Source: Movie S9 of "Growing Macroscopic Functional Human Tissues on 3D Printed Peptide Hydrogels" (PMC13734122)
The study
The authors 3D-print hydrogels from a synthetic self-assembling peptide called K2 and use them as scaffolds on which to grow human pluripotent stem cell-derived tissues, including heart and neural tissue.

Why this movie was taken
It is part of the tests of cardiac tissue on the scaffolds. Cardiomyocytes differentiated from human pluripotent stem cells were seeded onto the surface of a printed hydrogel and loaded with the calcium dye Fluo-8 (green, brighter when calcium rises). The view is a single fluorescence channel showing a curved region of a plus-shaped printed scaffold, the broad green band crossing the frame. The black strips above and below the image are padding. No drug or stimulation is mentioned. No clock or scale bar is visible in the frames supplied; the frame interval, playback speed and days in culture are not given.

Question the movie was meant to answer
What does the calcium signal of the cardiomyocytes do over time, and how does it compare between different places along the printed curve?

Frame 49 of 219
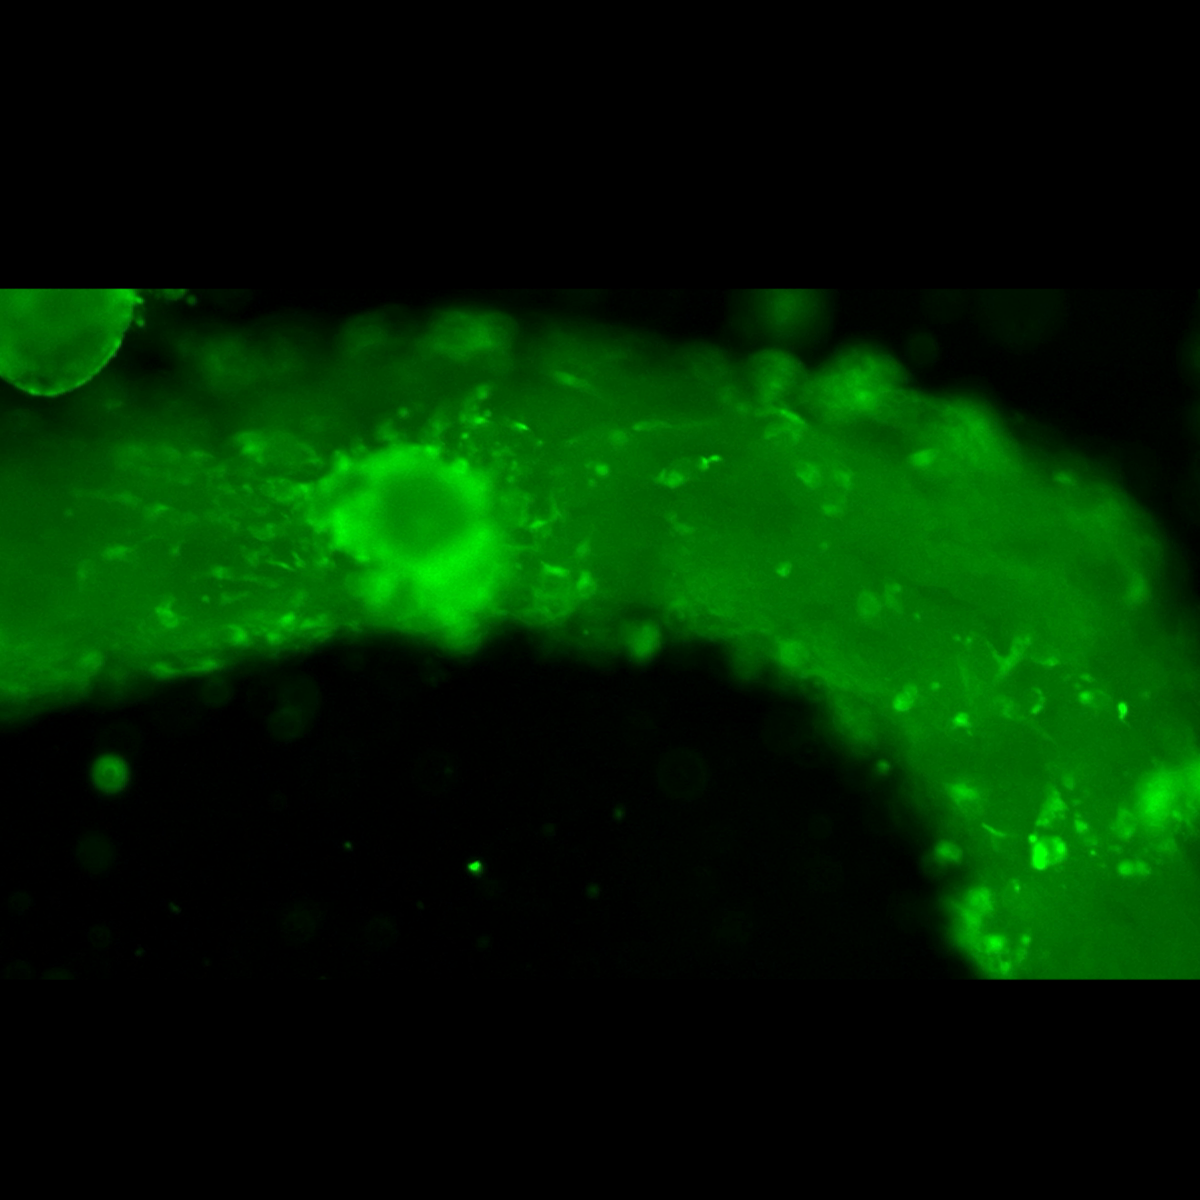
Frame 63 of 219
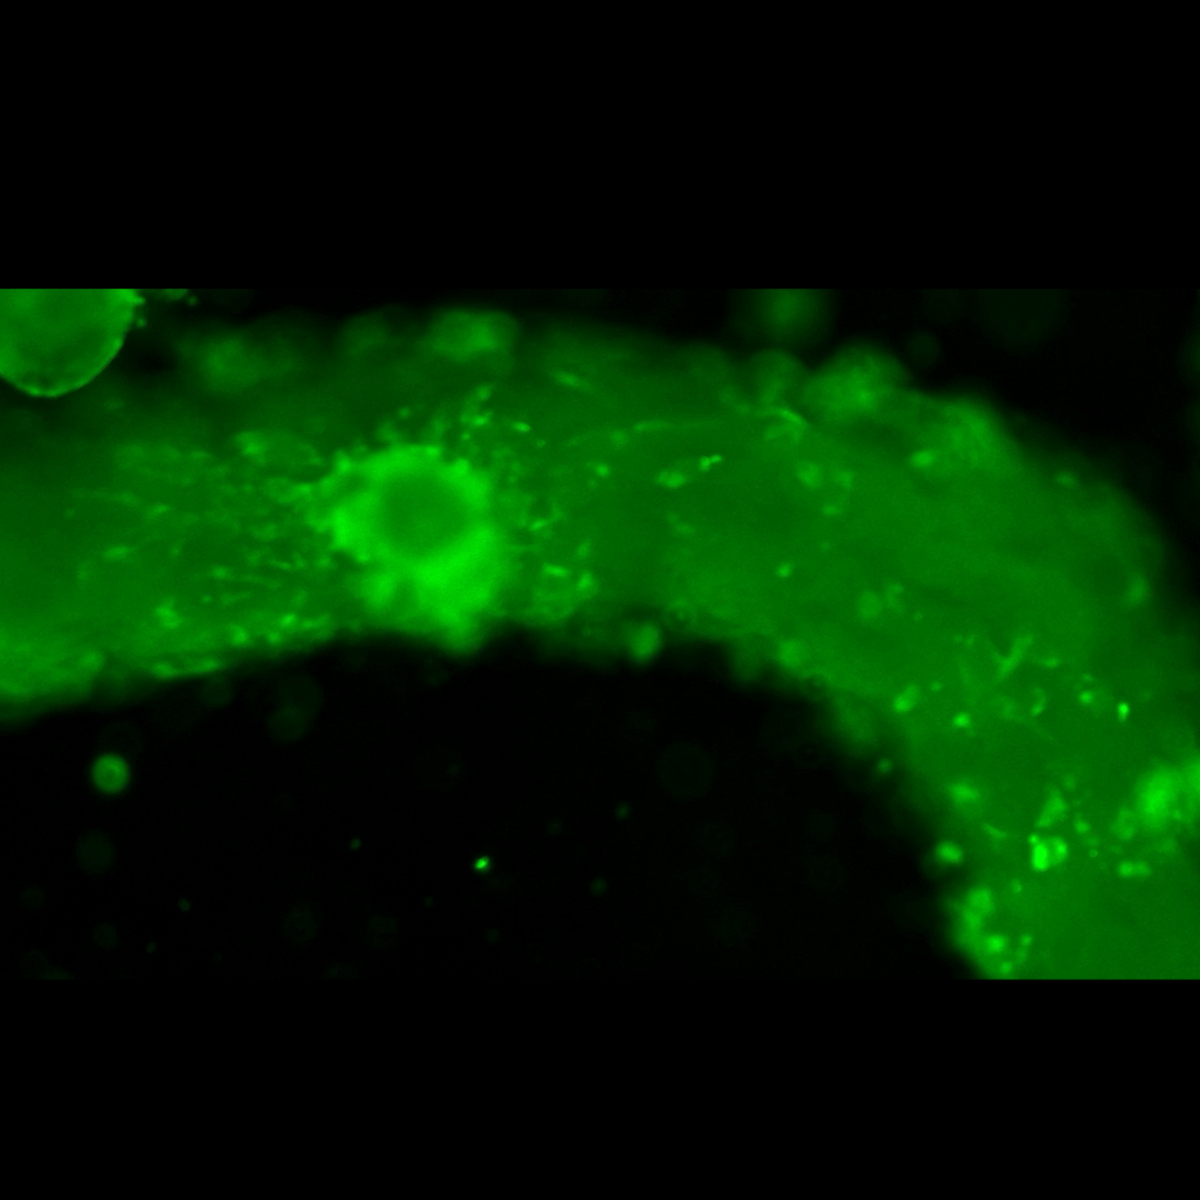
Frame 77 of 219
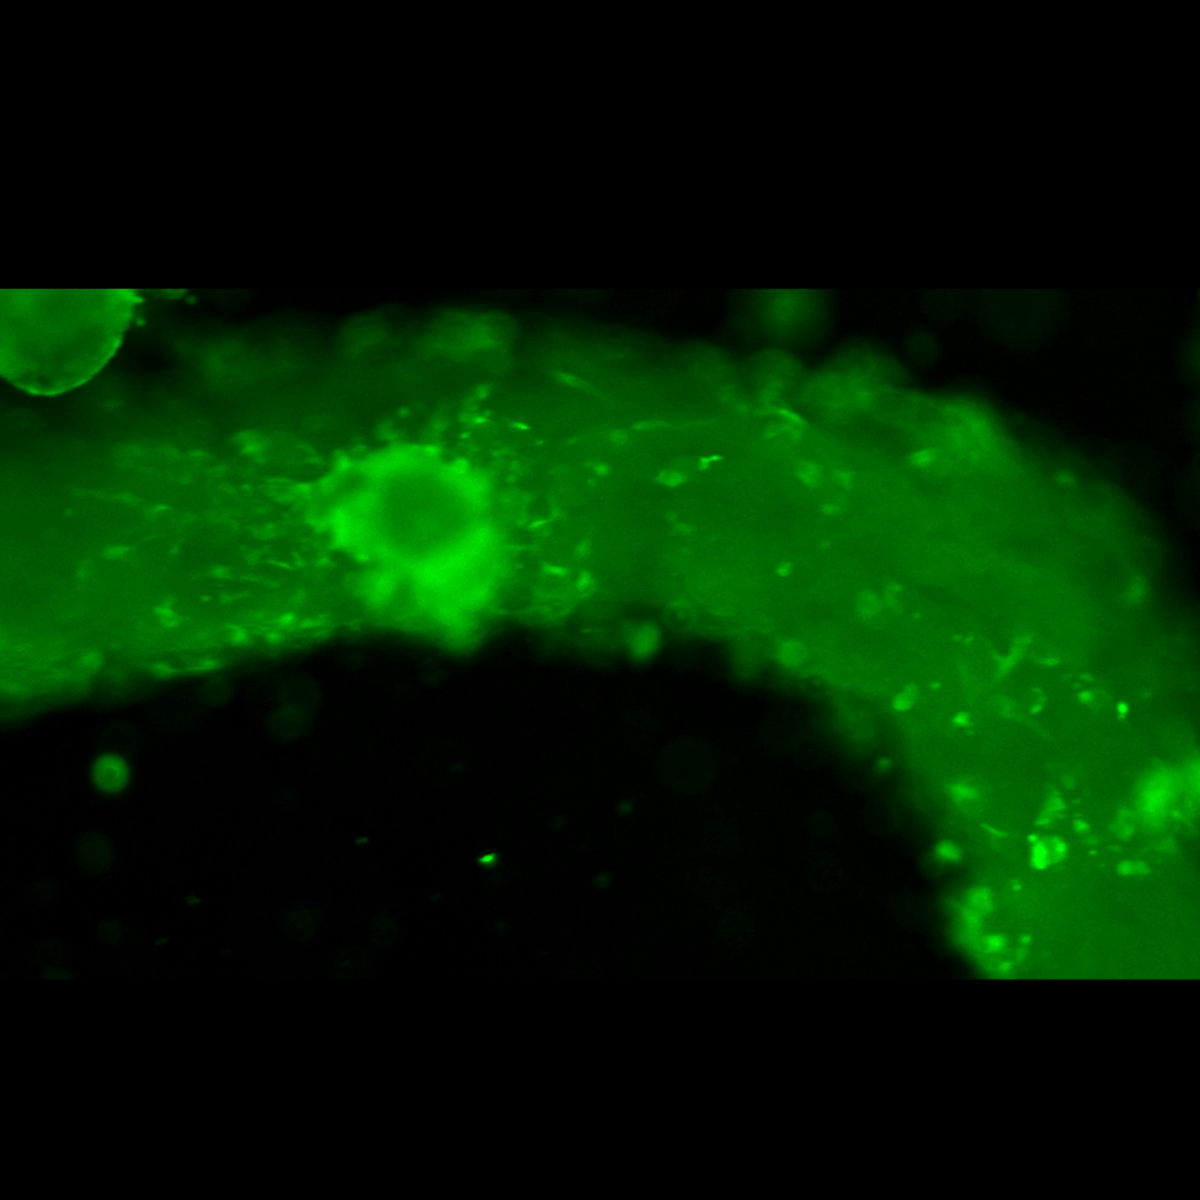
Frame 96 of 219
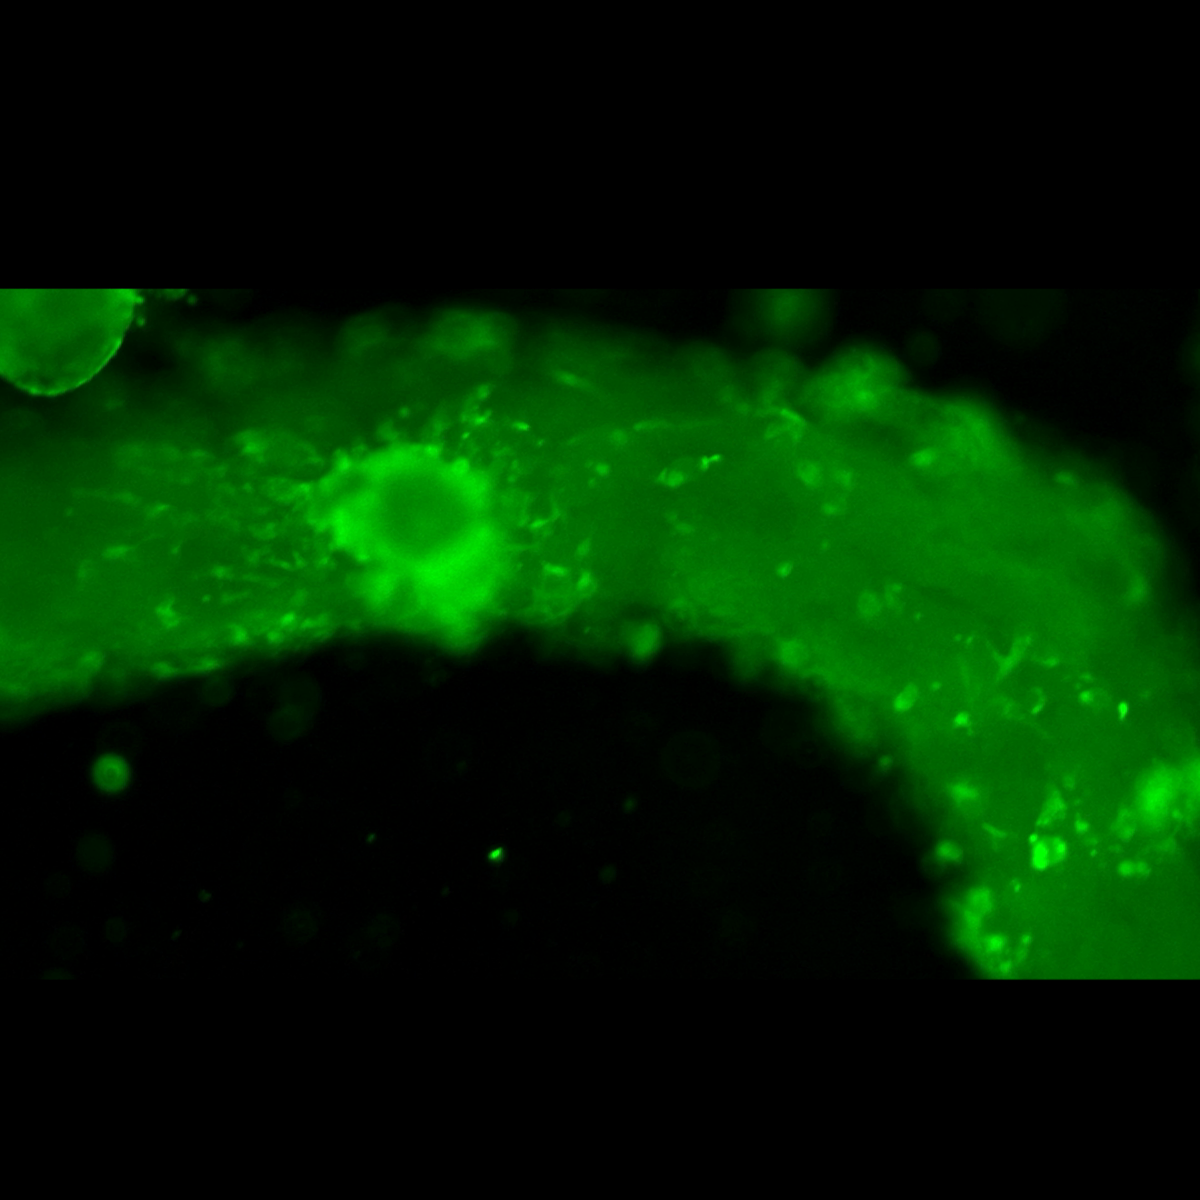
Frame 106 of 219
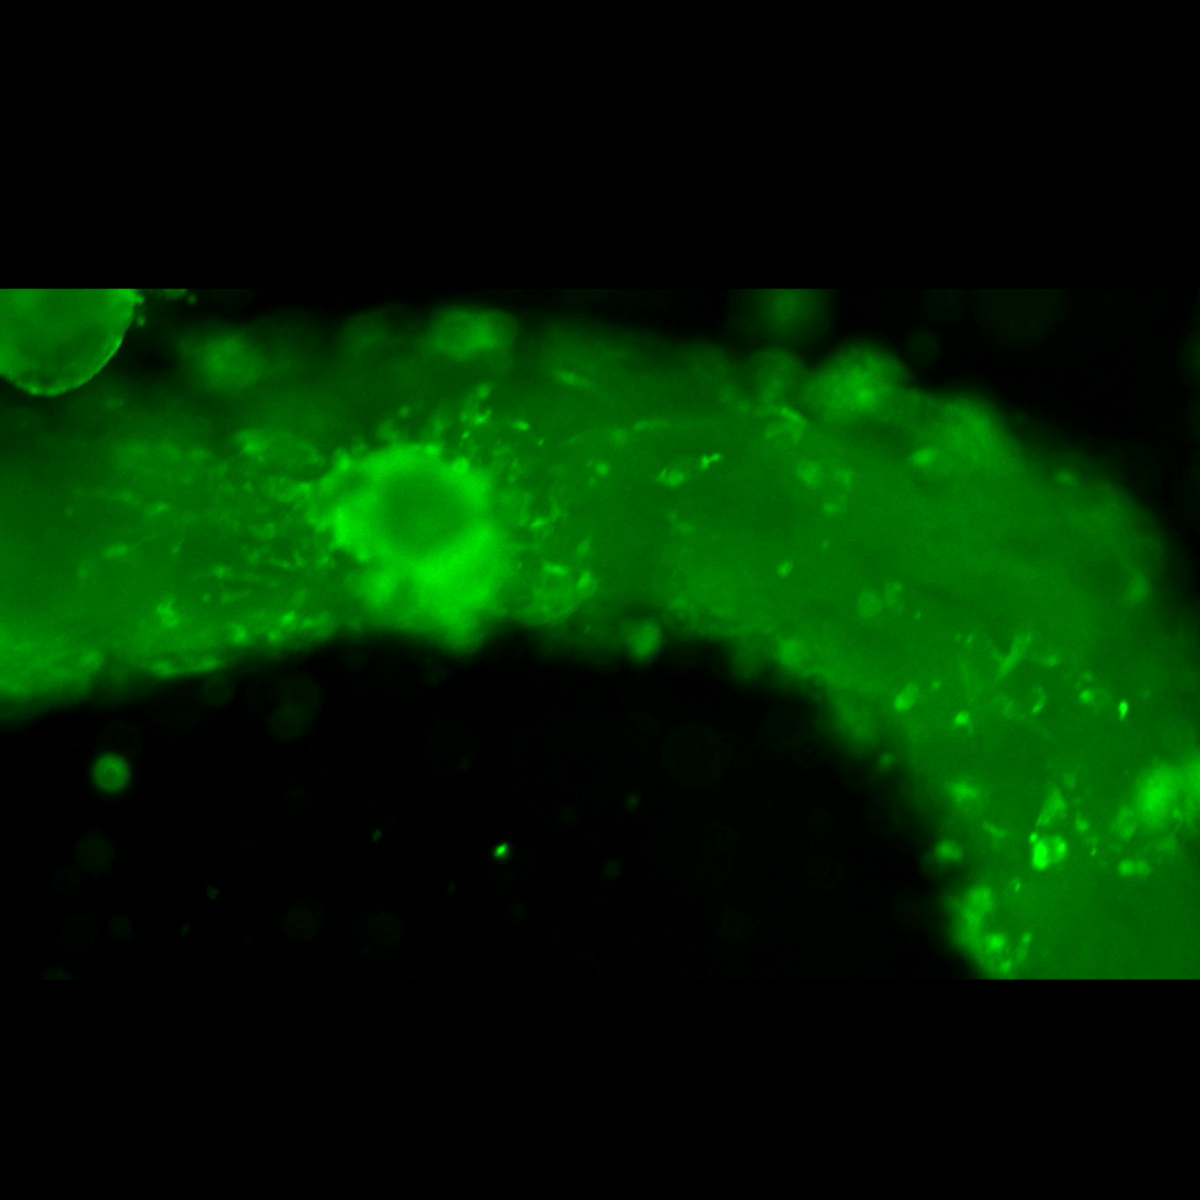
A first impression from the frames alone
A small cell group keeps its own slow, irregular calcium rhythm inside a regularly paced tissue. Frames show three separate rises, starting near 35, 106 and 165, against five on the bend near 3, 47, 92, 137 and 185. The intervals are about 71 and 59 frames against about 45, and the delay behind the latest bend beat wanders (about 32, 14, 28). The two signals move in opposite directions, for example at 38, 113 and 170-178, so bleaching, lamp drift or a general focus change cannot explain it. The longer interval contained two bend beats (47 and 92) and the shorter only one (137). Inference: this could be a protected pacemaker whose next discharge is delayed by weak electrotonic input from the surrounding tissue, as in modulated parasystole. Three events cannot establish that. Long-delay conduction with frequent failure remains an alternative.

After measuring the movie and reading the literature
Small heart-cell mound keeps a different beat
In one movie of lab-grown human heart tissue on a printed strip, one small round mound at the edge flashed three times while the surrounding tissue flashed five times; why it did so was not tested.

The tests that would name the cause (long recording, pacing, cutting the contact, another focal plane) could not be run, and the figure showing this experiment, Fig. 2E, could not be opened. What follows is an observation on one mound.

The strip of cells on the printed curve fires five times, at frames 2, 46, 93, 136 and 183 on the bend. One round mound at the outer edge, beside the bright lead mound, fires three times, at 36.5, 108 and 166. Its transients stand 30-42 grey levels above noise below 1, fill one disc about 48 pixels wide, and rise while the neighbour falls. Lamp, focus and bleaching cannot do that. Of 16 places measured, 13 follow all five beats. Images are distinct only every 2-5 frames because the authors screen-recorded, yet the mound's intervals (72 and 58) differ by more than that.

So the mound is not coupled one-to-one. Whether it is protected and modulated, as the first reader suggested, is untested. An already decaying signal at frame 1 suggests an earlier event near -27. Adding it gives delays of 16, 35, a miss, 16, 30, a miss, like 3:2 entrainment or Wenckebach-type block. Several things weaken this. The early event is inferred and its decay uneven. The last miss is followed for only 36 frames, when the longest delay was 35. Matched delays drift by up to 5 frames. Unrelated pacemakers met the same criterion, chosen after seeing the data, in 12-25% of simulated runs. The mound has no visible effect on the bend's intervals.

The one other calcium movie, S8, has three out-of-step groups. One left-edge group runs at 47-50 frames while the tissue runs at 48-61 and its lead grows from 5 to 29 frames, so it seems unlocked. The other two fire once per beat after 12-33 frames and may simply be late. None skips beats. Out-of-step spots thus recur in 1 of 1 movie, but the 3-against-5 pattern in 0 of 1.

The text read reports periodic oscillations in S8 and S9 and synchronous beating in S7, with no such exception; Fig. 2E may contain one. Entrainment and modulated parasystole are already measured or modelled with human cardiomyocyte spheroids (PMC12900431), and weakly coupled pacing spheroids are known (PMC6864514). What is left as new is one unplanned example. I rate it real, of a known kind, cause unknown.

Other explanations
(1) Free-running uncoupled mound with variable cycle: about 45%. For: one S8 left-edge group has intervals 50, 48, 47, 50 against the tissue's 55, 48, 61, 55, and leads it by 5, 10, 10, 24, 29 frames. Against: the S9 mound's 71.7 and 58.0 need roughly 10% or more cycle jitter, untested.
(2) Within the partly coupled form (40%), Wenckebach-type conduction or modulated pacemaker: not separable. Delays of 16-35 frames are a third to three quarters of a tissue cycle over tens of pixels, very long for plain conduction (inference); frame time is unknown.
(3) Global optical artefact (focus, lamp, bleaching, repeated frames): <3%. Touching mounds move in opposite directions; repeats only coarsen timing.
(4) Mound loose or at another depth: 10-20%, overlapping (1). Single wide-field plane; contact is apparent only in projection.
(5) Non-cardiac calcium oscillation: about 10%. The movie has no marker of cell type. The (700,365) mound's slow double rise shows that other kinds of signal may exist at this edge.

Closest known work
Nearest, PMC12900431 (opened in part): hiPSC-CM spheroids driven by an attached light-activated spheroid, with phase response curves, N:M entrainment, and a modulated-parasystole model. Same: human cardiomyocyte cluster facing a faster rhythm; ratio 0.66 tested, about 0.70 here. Differs: controlled stimulation and voltage readout for about an hour. Left as new: only an unplanned, three-event example on printed tissue.
PMC6864514 (opened): pacemaker spheroids beside myocyte monolayers, reduced coupling helps them pace. Differs: rat cells, TBX18, designed geometry.
PMC6610482 (opened): conduction delay and 2:1 block in hiPSC-CM isthmuses under fast pacing.
PMC9970973 (opened): adult cells on hiPSC-CM, only partly coupled early. Differs: two cell types.

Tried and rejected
Rejected as causes: global brightness, bleaching, focus or lamp; light spill from the lead mound; an exactly regular independent clock (71.7 against 58.0). Looked for and not found: other tissue with the late rhythm, apart from drifting debris and motion edges; an effect of the mound on the bend.
Not established: 3:2 locking (12-25% by chance). 
Against a wide reading: in S8 no group missed beats; the top-left group fires 12-20 frames after the tissue and the round right-edge spot 21-33, both about once per beat, so delayed following is open. S8 events before about frame 65 were read by eye during a focus change and entered by hand in a check. S8 traces at (530,230) and (266,180) were set aside as weak or mixed with tissue motion. S7 and S5 tile motion (median r 0.83 and 0.45) agrees with the paper but does not resolve mounds.

